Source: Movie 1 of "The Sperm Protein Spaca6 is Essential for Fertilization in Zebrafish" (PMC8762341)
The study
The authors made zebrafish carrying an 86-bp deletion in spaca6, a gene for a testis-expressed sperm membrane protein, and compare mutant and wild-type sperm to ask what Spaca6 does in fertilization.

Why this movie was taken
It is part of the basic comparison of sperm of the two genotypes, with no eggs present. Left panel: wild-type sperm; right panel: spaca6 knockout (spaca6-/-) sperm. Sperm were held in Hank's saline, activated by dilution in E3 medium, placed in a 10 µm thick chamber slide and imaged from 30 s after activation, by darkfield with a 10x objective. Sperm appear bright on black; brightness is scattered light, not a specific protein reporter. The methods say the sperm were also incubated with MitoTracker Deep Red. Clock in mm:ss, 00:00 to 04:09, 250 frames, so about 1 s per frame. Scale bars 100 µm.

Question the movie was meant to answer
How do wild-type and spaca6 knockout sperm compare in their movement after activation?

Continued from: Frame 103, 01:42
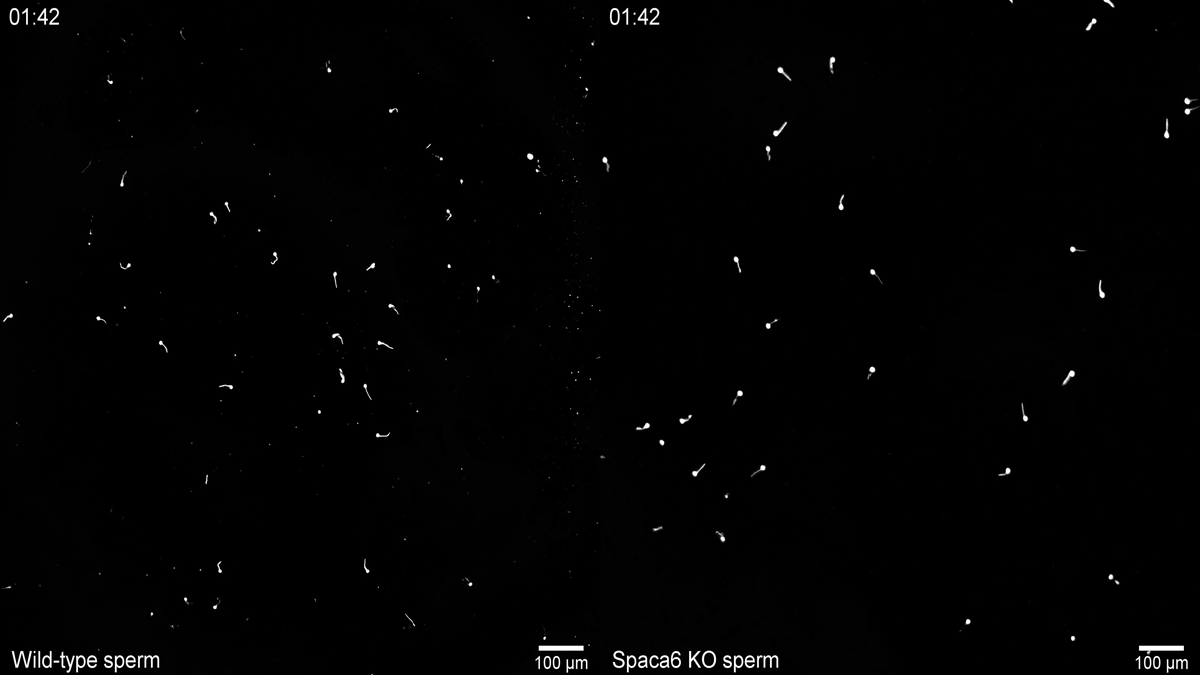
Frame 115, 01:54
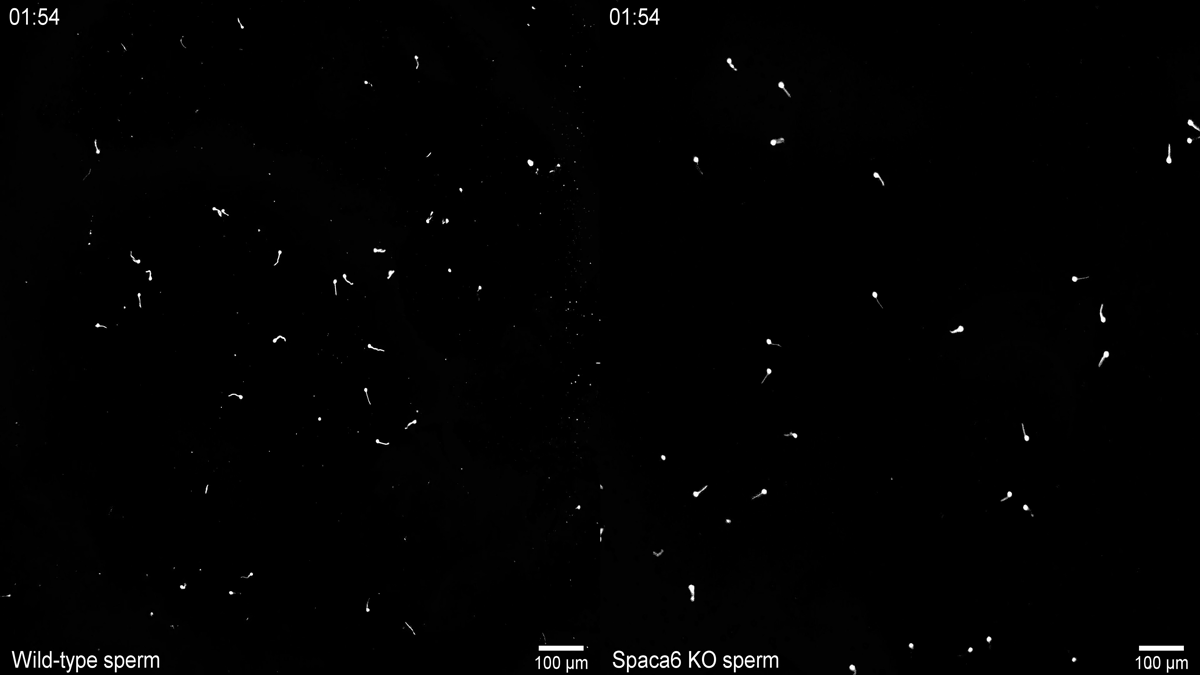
Idle knockout flagella can still be switched on about 144 s after activation. Another straight-tailed mutant, like earlier late starters, only drifts for the first 6 s, then bends its tail and swims at roughly 22–27 µm/s in a tight loop about 50 µm wide. Usable ATP was therefore present; a strongly asymmetric beat probably makes the loop, and rising calcium is known to tighten the paths of zebrafish sperm (PMC4749565). Another mutant had swum away close beside it a few seconds earlier, but whether that was the trigger is unknown.

Beat output also fluctuates in running cells. One mutant slows from about 26 to 10 µm/s after allowing for drift, then returns to about 24, so its slowing was not exhaustion. Others hold 20–28 µm/s, and one completes a broad U-turn at about 27–32. Two steady cells near 9–10 µm/s remain candidates for ATP decline.

Two mutants pass close together and part. Several wild-type swimmers make about 21–27 µm/s and others 10–14, again beside near-stationary, straight-tailed sperm.

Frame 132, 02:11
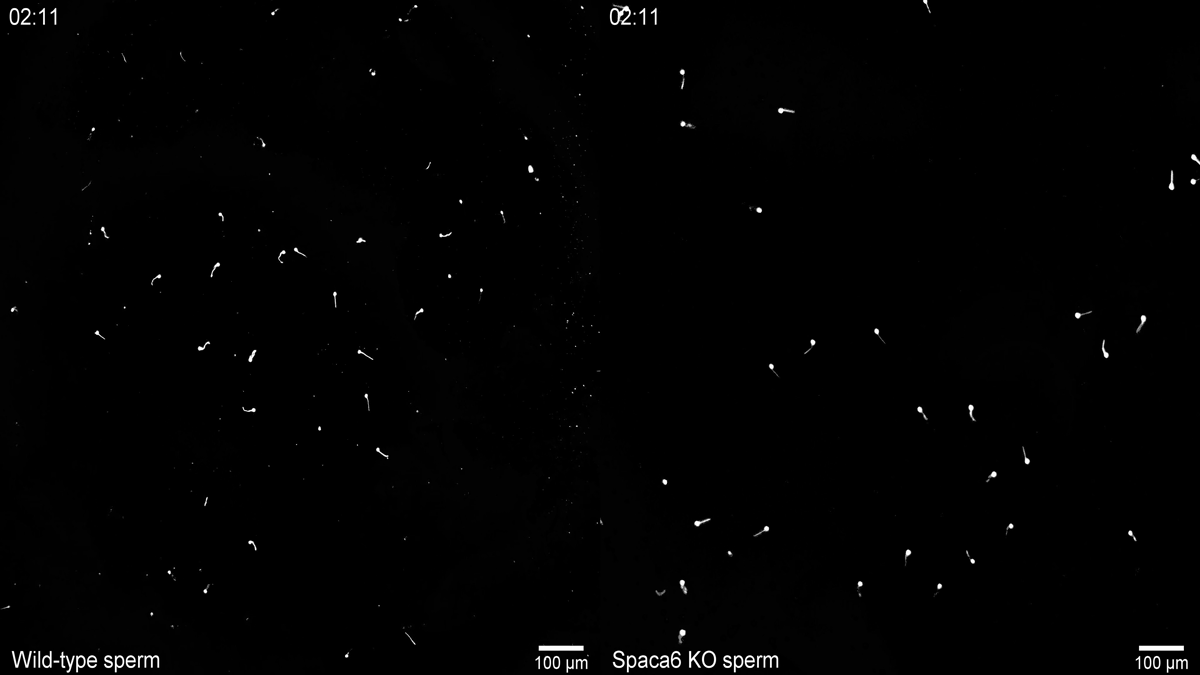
The faster knockout sperm still drive strong, steered swimming about 161 s after activation. At least five tracked mutants hold roughly 20–29 µm/s after allowing for drift, with little or no progressive fading over 17 s, so dynein-driven bending is still being fuelled.

Two mutants show persistent turning bias. One makes a tight loop, runs side by side with another mutant for a few seconds, then parts and turns again in the same sense. The other makes a broad turn, from across the flow to downstream and then upstream, in the opposite sense at about 16–22 µm/s. A sustained asymmetric beat probably drives both; swimming along opposite chamber walls could explain the opposite senses.

Another mutant crosses a straight-tailed drifter and swims on. Two slow mutants advance steadily at about 8–10 µm/s and others at 10–15, so weaker beating, perhaps from low ATP, remains possible there.

The fastest wild-type swimmers still make about 20–27 µm/s, others 10–18, and straight-tailed wild-type cells barely move. Both genotypes now contain a fast and a slow class, so lasting propulsion still does not appear to require Spaca6.

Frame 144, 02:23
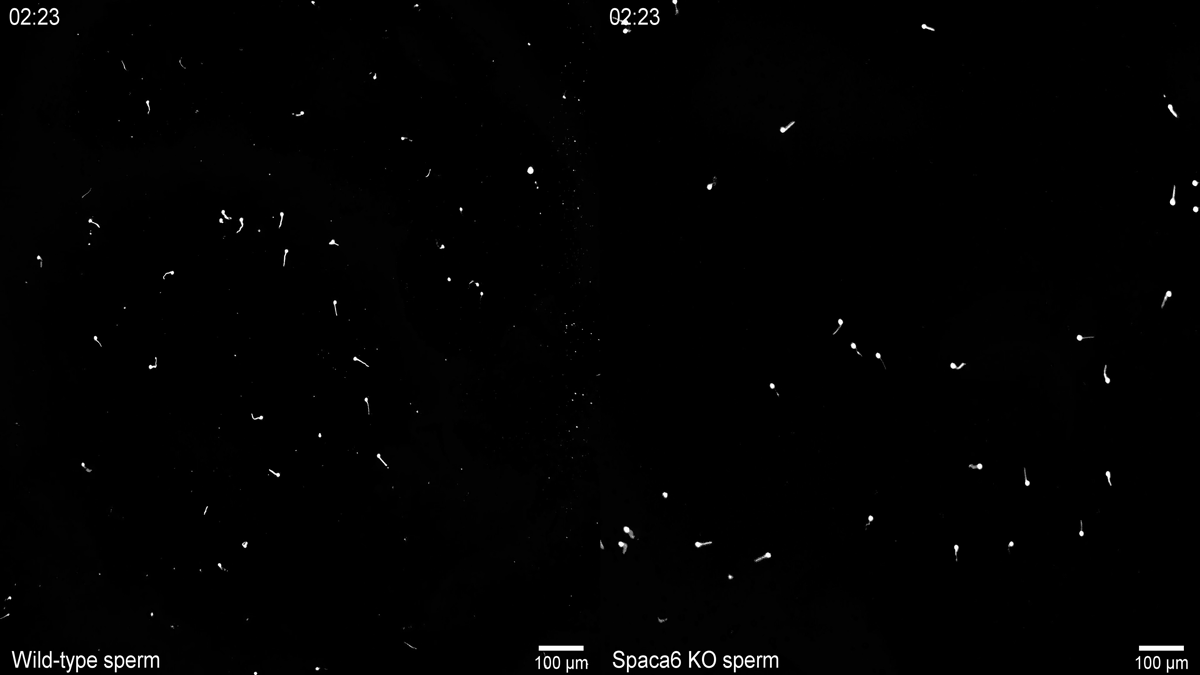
The knockout population is spreading into fast and slow swimmers about 173 s after activation. Several mutants still make roughly 20–27 µm/s after allowing for drift, but two are steady near 15–16 µm/s and at least three hold only 10–12 in even steps, still bent-tailed and moving upstream. Sustained slowing like this fits flagella running low on ATP better than the earlier brief stalls did, although wall contact remains possible and the sample is small.

The fast mutants still steer. One makes a U-turn at about 23–30 µm/s; another crosses a straight-tailed drifter, swims on and curves downstream in the opposite sense at 20–27, so lasting beat asymmetry does not require a slowing flagellum. A third turns more sharply and drops from about 20 to 12 µm/s. Another passes within about 40 µm of a drifter without deviating.

One apparent wild-type track covers about 260 µm, near 22 µm/s, while straight-tailed neighbours hardly move. The best swimmers of the two genotypes still overlap.

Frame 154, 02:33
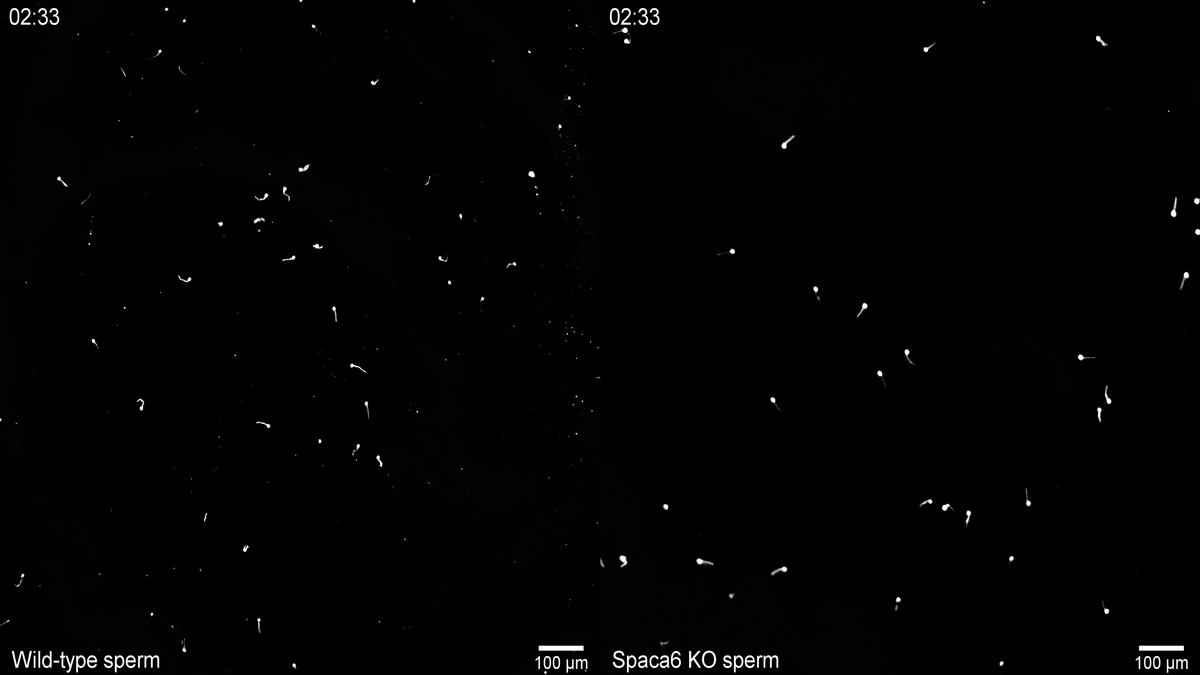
The knockout population is slowing more broadly about 183 s after activation, although not uniformly. One mutant sperm still makes about 25 µm/s after allowing for drift and a newly arrived one about 30, but most of the other tracked upstream or cross-stream swimmers are spread over roughly 8–18 µm/s. They move in fairly even steps with bent tails, so their beat continues at lower output. Falling ATP is the likeliest explanation, since the slowing now appears in several separate cells, but wall contact is not excluded.

One mutant swims downstream at about 20–25 µm/s for 5 s, then stops near 02:29: its tail straightens within about 2 s and it only drifts. Earlier cells started from such a state, so this may not be exhaustion. Another turns from across the flow to downstream, then turns tightly, probably through an asymmetric beat.

Two mutants pass almost in contact and swim apart, again without sticking. Wild-type swimmers are spread the same way, from about 9–15 to 20–26 µm/s, so the slowing is shared by both genotypes and is not an effect of losing Spaca6 that this movie reveals.

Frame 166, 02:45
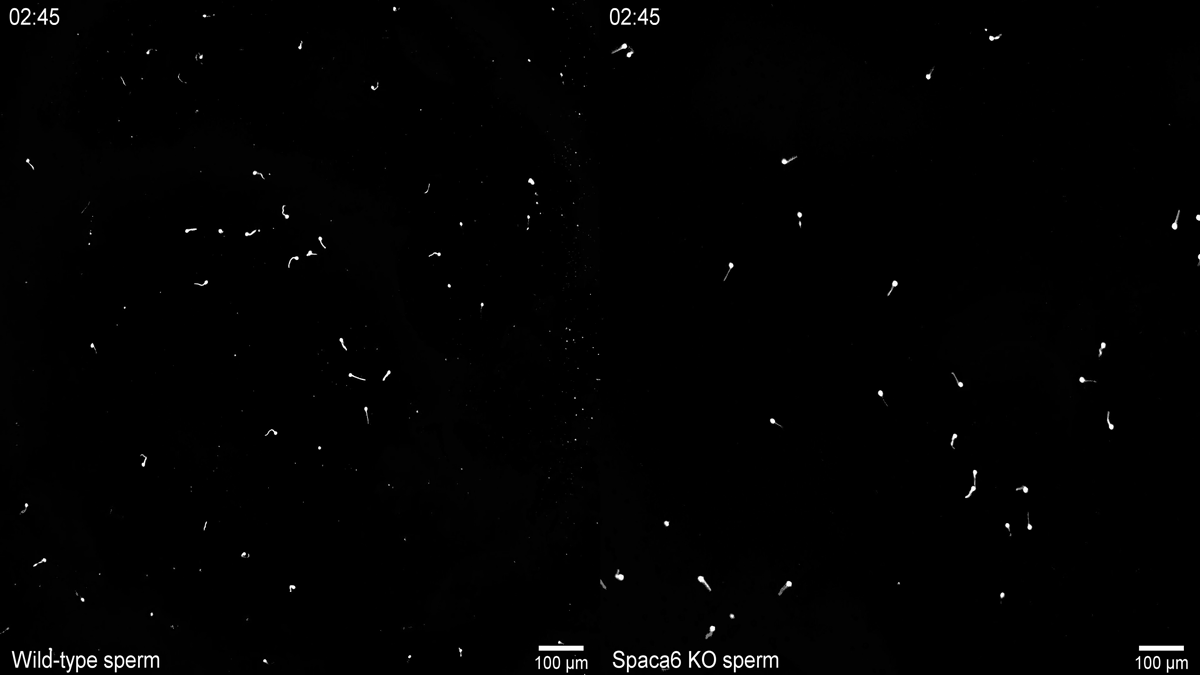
An idle knockout sperm starts its flagellum about 190 s after activation. It had drifted with a straight tail since the movie began, then from about 02:40 swims upstream and reaches roughly 22 µm/s after allowing for drift, faster than several cells that swam throughout. A flagellum that had been resting may have spared its ATP, which fits the energy-decline idea without proving it. At nearly the same time a neighbour swimming upstream at about 21 µm/s stops, its tail straightens, and it drifts.

The population is uneven rather than uniformly fading. One mutant holds about 26–28 µm/s and another about 20–22, while three others stay near 15–18 and two or three near 8–12, all in fairly even steps. A further mutant makes a U-turn at about 20 µm/s, then slows to about 12 as its tail straightens. Falling ATP or a calcium-dependent change in beat could explain that.

A fast-turning mutant overlaps a slower one and parts within seconds; another crosses a drifter's tail without dragging it. Wild-type swimmers likewise span about 9–12 to 20–24 µm/s beside cells that barely move, so slow swimming is not specific to Spaca6 loss.

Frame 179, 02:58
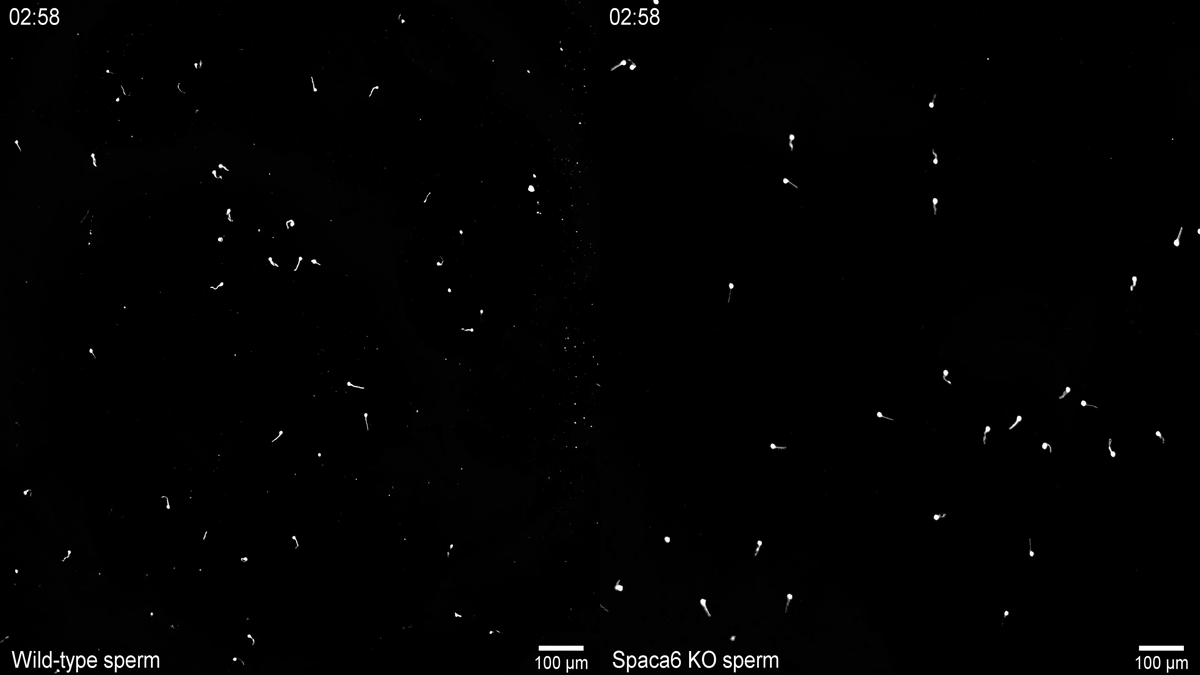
A knockout sperm that had crept at a steady 8–10 µm/s for about 2 min, since entering the field near 00:50, switches to fast swimming at about 02:51. Within a few seconds it makes about 27 µm/s after allowing for drift, its tail newly kinked, about 203 s after activation. That cell was never out of ATP, so a calcium-dependent change in beat or release from the wall fits better, and even prolonged slow swimming is a poor sign of energy decline.

Two other mutants hold about 24–25, while most tracked neighbours stay at 11–21; falling ATP remains plausible for the slow ones. The late starter of the previous interval already falls from about 17 to 11. One mutant swings from downstream to upstream at 10–14, so slow flagella can still steer, and another circles tightly, probably through a strongly asymmetric beat.

Two mutants pass almost in contact with drifters and swim on, again without sticking. Wild-type swimmers make about 14–24 µm/s while straight-tailed neighbours barely move, so the two genotypes still overlap.

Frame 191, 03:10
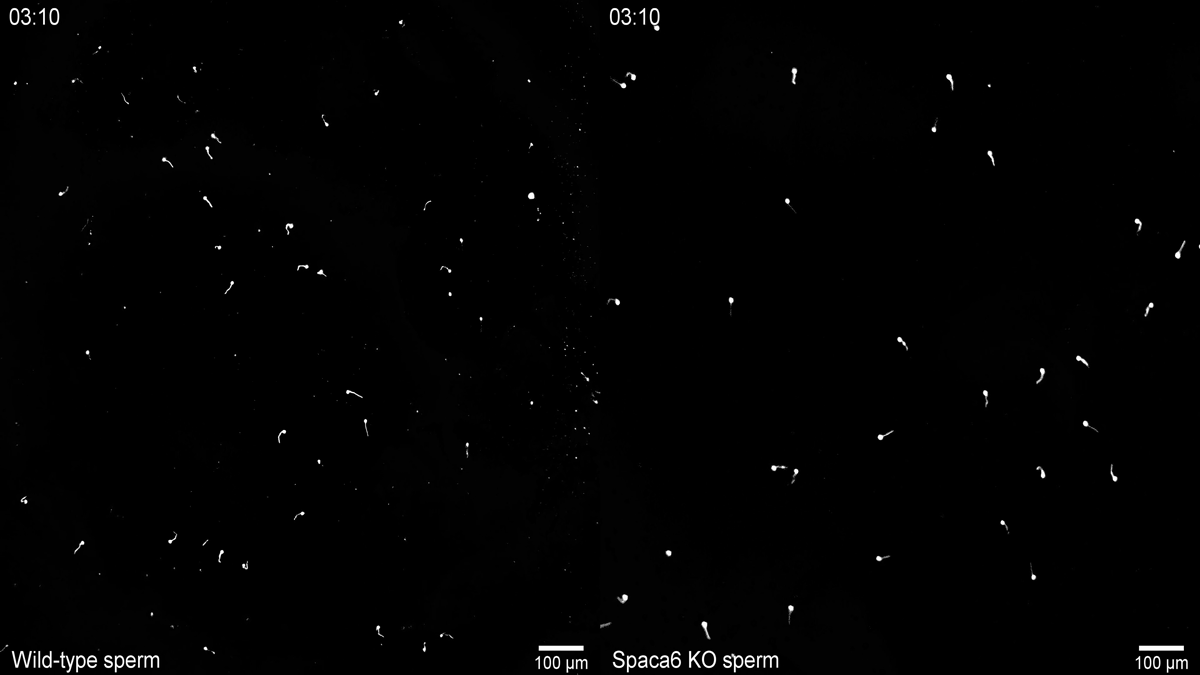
Part of the knockout population still has enough ATP for fast, steered swimming about 220 s after activation, while much of it beats at lower output. One mutant sperm swims downstream, overlaps an oncoming upstream mutant at about 2 s, then completes a U-turn at roughly 18–24 µm/s; the other continues at about 25. Their head-on encounter leaves neither stuck nor slowed, and a sustained asymmetric beat probably drives the turn. Another mutant swims a tight loop about 65 µm wide.

The mutant that stopped near 02:42 now restarts at about 02:59: after some 15 s of drifting, its straight tail bends again and it swims upstream at about 20 µm/s. One flagellum can therefore run, rest and run again, so a stop need not mean exhaustion.

Two more fast mutants hold about 22–24 µm/s after allowing for drift, but at least five others advance at only about 8–15. That still fits partial ATP decline, with wall contact or calcium-dependent beat changes as alternatives. A mutant at about 17 reaches a drifter's tail at the end, too late to judge attachment.

Wild-type swimmers make about 12–25 µm/s beside straight-tailed cells that barely move, again overlapping the mutants.

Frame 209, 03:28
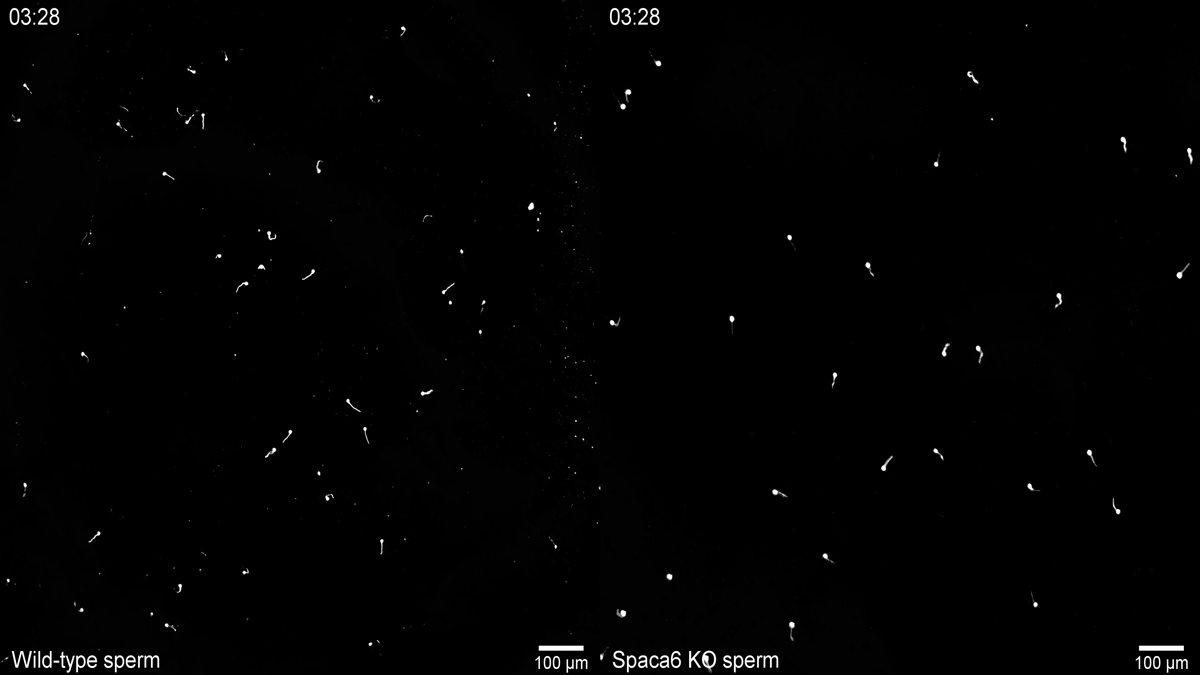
The faster knockout sperm now reach only about 20–24 µm/s after allowing for drift, about 238 s after activation, while more of the tracked mutants beat at lower output. At least three advance upstream in even steps at about 12–13 µm/s and two more at only 8–9, which fits falling ATP, although wall contact remains possible. Slowness is still reversible in some: one mutant creeps at about 9 µm/s for 12 s, then reaches roughly 20, so its flagellum had kept usable ATP.

The mutant that had reached a drifter's tail swims clear at about 16 µm/s. Another overlaps a different drifter and leaves it undisturbed. A third almost touches a slower swimmer, then separates and curves downstream at about 17–21, probably through an asymmetric beat. None of these contacts lasts.

One apparent wild-type track makes about 22 µm/s while straight-tailed neighbours barely move, so the best swimmers of the two genotypes still overlap.

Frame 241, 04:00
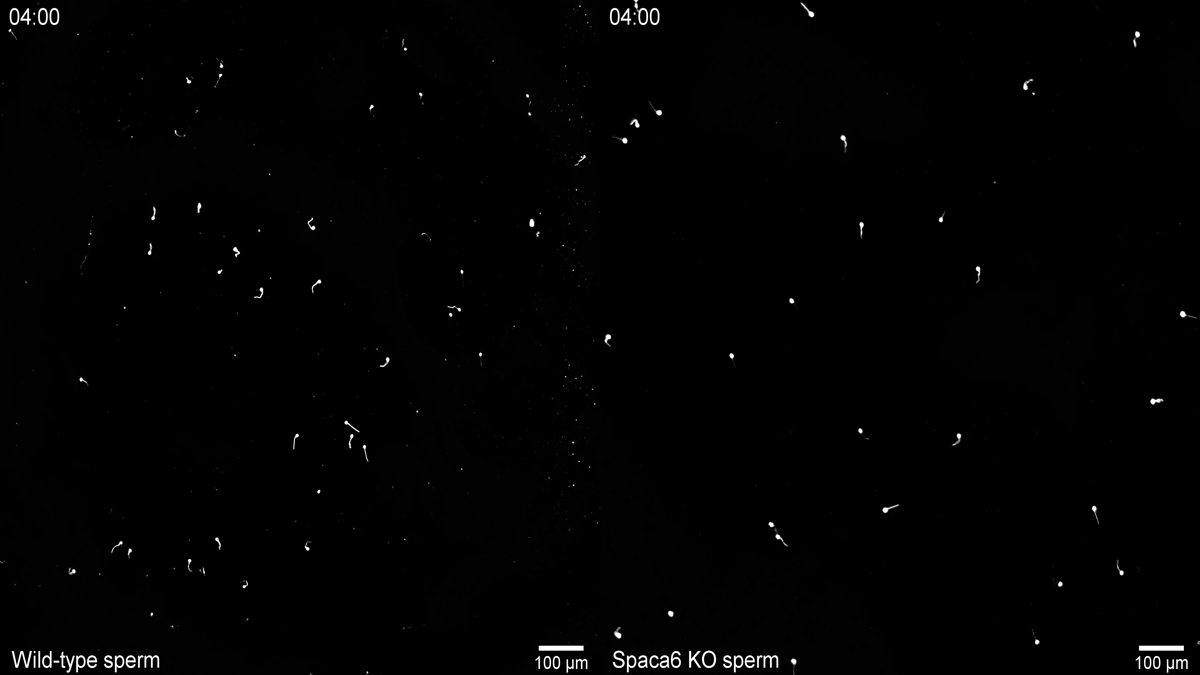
The knockout sperm that are still swimming have lost more beat output by about 270 s after activation, and many now spend it on turning. The fastest tracked mutants reach roughly 16–21 µm/s after allowing for a now weaker drift, with none near the earlier 25. Four swim upstream in even steps at about 7–14 µm/s, their tails still bent. One crossing the flow slows to about 5–6; it is the cell that began swimming only near 02:40, so a long rest did not keep it fast. This shared, lasting decline strengthens the case for falling ATP, although dwindling calcium signals or wall contact could contribute.

Four mutants steer through large turns. One circles about 100 µm wide, always in the same sense; another swings the opposite way. Lasting beat asymmetry therefore outlives peak speed. Two mutants come close together and part, again without sticking.

Most tracked wild-type swimmers have also faded, to about 8–14 µm/s, but two still make about 20–24 and are now the fastest cells. One straight-tailed wild-type sperm, motionless for over 30 s, bends its tail near 03:48 and swims at about 12, so late starts are not a mutant trait. With so few cells, this gives no clear sign that Spaca6 is needed to sustain motility.

